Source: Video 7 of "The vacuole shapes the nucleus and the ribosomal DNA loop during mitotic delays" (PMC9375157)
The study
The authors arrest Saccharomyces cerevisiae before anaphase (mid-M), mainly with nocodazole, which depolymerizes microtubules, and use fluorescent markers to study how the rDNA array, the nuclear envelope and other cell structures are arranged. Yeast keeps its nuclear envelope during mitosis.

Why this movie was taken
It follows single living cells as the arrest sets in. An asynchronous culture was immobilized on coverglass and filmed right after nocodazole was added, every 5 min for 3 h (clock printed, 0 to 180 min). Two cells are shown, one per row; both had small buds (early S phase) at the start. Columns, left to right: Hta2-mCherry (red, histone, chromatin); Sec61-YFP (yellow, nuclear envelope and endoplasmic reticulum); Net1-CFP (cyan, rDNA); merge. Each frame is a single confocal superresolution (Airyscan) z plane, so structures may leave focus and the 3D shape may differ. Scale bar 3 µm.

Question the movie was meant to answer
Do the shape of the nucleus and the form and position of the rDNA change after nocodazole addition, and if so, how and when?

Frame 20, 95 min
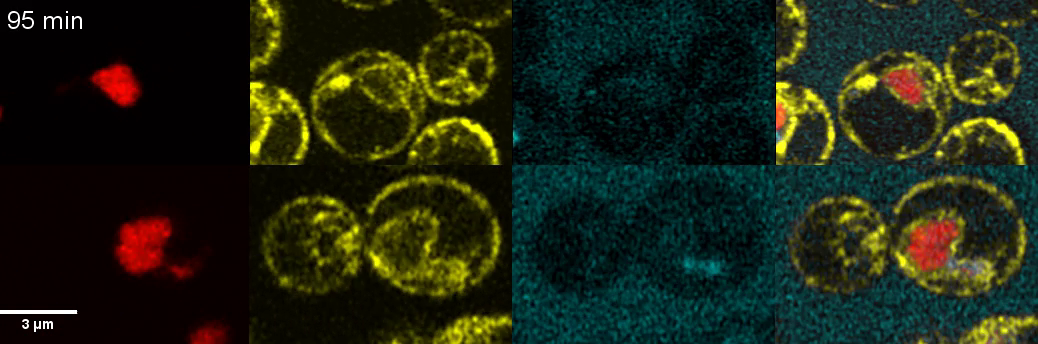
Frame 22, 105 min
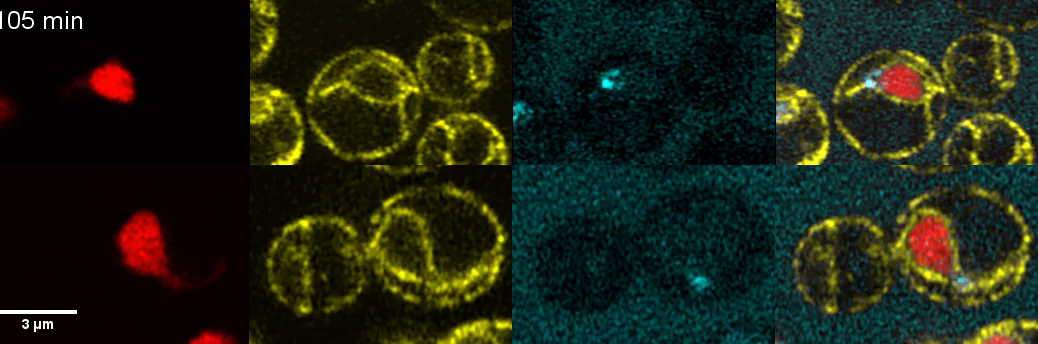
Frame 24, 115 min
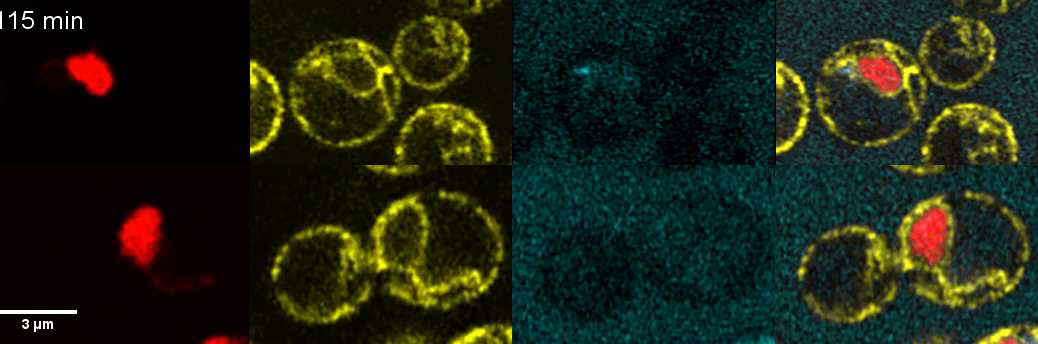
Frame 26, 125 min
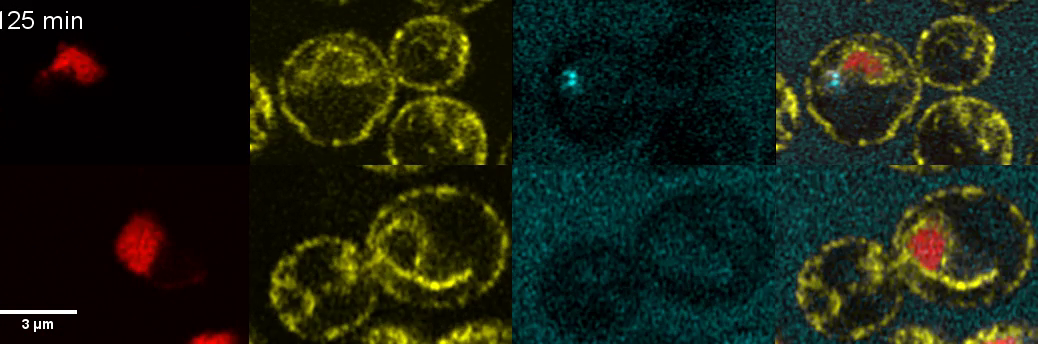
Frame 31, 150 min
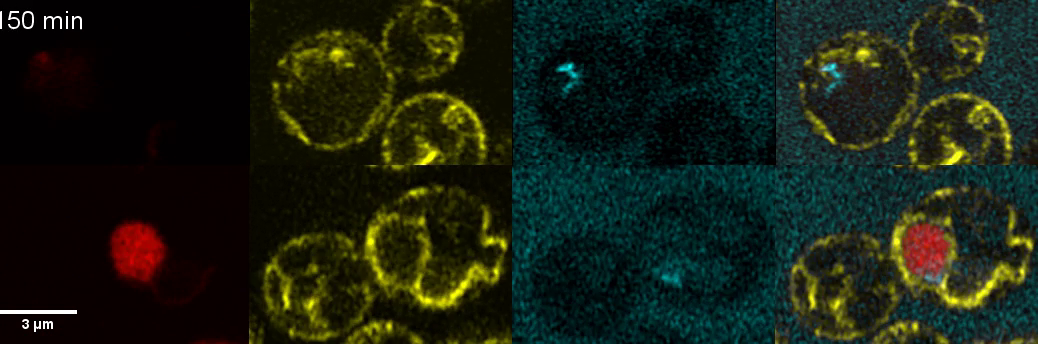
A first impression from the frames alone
A free-ended chromatin strand along the vacuole later appears as a closed loop around an unlabelled hole. Seen: at 105-115 min a thin Hta2 strand of nearly 3 µm leaves the bulk chromatin, curves along the vacuole-like space and ends in a knob. From about 145 min it looks like a handle, and at 155-160 min it returns to the bulk chromatin. Sec61 lines the loop and at 165 min rings a dark hole. Known: nocodazole-arrested nuclei can form handbag or ring shapes around the vacuole. Inference: the vacuole may act as the mould, with the arm growing round it until its tip meets the main nucleus. The frames do not show how a free end becomes a return path. The tip could fuse or just touch, the strand could always have been a loop cut by one plane, or the arm could have widened so that its chromatin lies against the walls.

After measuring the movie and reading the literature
Thin nuclear arm later appears as a ring
In one of two filmed yeast cells held before chromosome separation, a thin nuclear arm that looks free-ended in one optical slice later looks like a ring, and a single slice cannot tell whether a cup-shaped arm was cut at a new angle or its tip grew round to the nucleus.

Budding yeast keeps its nuclear envelope in mitosis. Held before anaphase, it makes extra envelope beside the nucleolus, and the rDNA leaves the main nuclear mass in an arm or handle. The first reader saw such an arm with a free end, then a closed ring, and asked how one became the other. That cannot be settled here: the cell was filmed in one plane, without a vacuole marker or a test of continuity.

Both views are real, in one of two cells. The arm is 2.5-3.1 µm long at 105-115 min and ends in a knob; no threshold encloses a hole in any of seven frames from 85 to 115 min. At 155-160 min a ring encloses about 1.3-1.45 µm2. The upper cell makes no stable ring.

Faint closed contours of histone appear earlier, at 120-135 min, around a space that still holds some histone signal. Yet their return side carries less Sec61 than the hole itself at 125-145 min; a Sec61-backed return wall comes only at 155-165 min. The early contours may therefore be an oblique sheet or out-of-focus chromatin. At 170-180 min a speckled disc replaces the ring.

I favour a cup-shaped extension cut at changing angles, at about 50%. The floor, the disc and the authors' remark that such nuclei reorient support it. Against it, bulk area and edge sharpness show no focal shift at 115-120 min. A tip that folds back and touches the nucleus remains at 30%, and the late Sec61 wall fits it. Fusion is untested and has no support. None of two other time-lapses shows strand then ring; Video 10 has a ring in two frames, when the nuclear bulk has left the plane.

The idea is already published. Figure 8A draws the bar that bends until its lobes touch, and Figure S5's title says the flare folds back and overlaps the nucleus. Figures 3, 4 and S3 show the handle, its two envelope faces, the vacuole and the ladle. The proposed junction test is done: loops are not reduced without nucleus-vacuole junctions. A later review leaves interconversion by fission and fusion open, and another paper explains how the cut alters such outlines. Only this cell's late views go undescribed: the caption calls 100-145 min finger-like. That is a small refinement.

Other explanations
1. Tip folds back and touches or overlaps the main nucleus without fusing (the paper's class II route), about 30%. For: V6, Figs 3G-H and S3J-K show touching and overlapping lobes; a Sec61-backed return wall appears only at 155-165 min, after the free-ended strand, as late closure would give. Against: the knob is not seen travelling to the bulk, and a faint contour precedes the wall.
2. Tip fuses with the nucleus, about 4%. Not testable from sections; no evidence for it.
3. A complete thin handle was always present and left the plane, about 13%. For: explains 7 of 7 open frames at 85-115 min. Against: Hta2 within the contour at 120-135 min.
4. Display or glare artefact, about 3%. Against: far side of the bulk near zero, no saturation from 120 min, ring backed by Sec61 at 155-165 min. Out-of-focus light could still make much of the early floor and return arc.

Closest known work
Nearest: PMC9375157 (source, opened): same structure, same proposed route; left as new is only the description of one cell's views from 120 to 180 min. PMC10298490 (opened; review by the same group): repeats the models and says it remains to be determined whether class I and II loops are interchangeable through envelope fission and fusion. PMC9107791 (opened): tongue-like nuclear protrusions curling round the vacuole in nocodazole by electron microscopy, and a scheme in which one nucleus gives horseshoe, round or doughnut profiles by plane of cut; differs in being fixed sections for nocodazole. PMC12090705 (opened): Nem1-depleted bars, loops and unresolved hairpins; closure in nocodazole not seen in the passages read.

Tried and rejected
Fixed-threshold hole count was cutoff-dependent; replaced by a threshold scan at three smoothings. Polar profiles had weak or bulk-contaminated upper sectors, so only hole-centre values were kept. Lower-right haze includes the arm and was not used. I first held that closure clearly precedes 145 min and that a focal change explained it: the Sec61 test at the return arc and the focus test at 115-120 min both weakened this, and I lowered it from 65% to 50%. V10 small holes of 40-60 px at other times were not counted, and its 160-min one did not survive the second smoothing. Net1 tracing dropped, too dim.

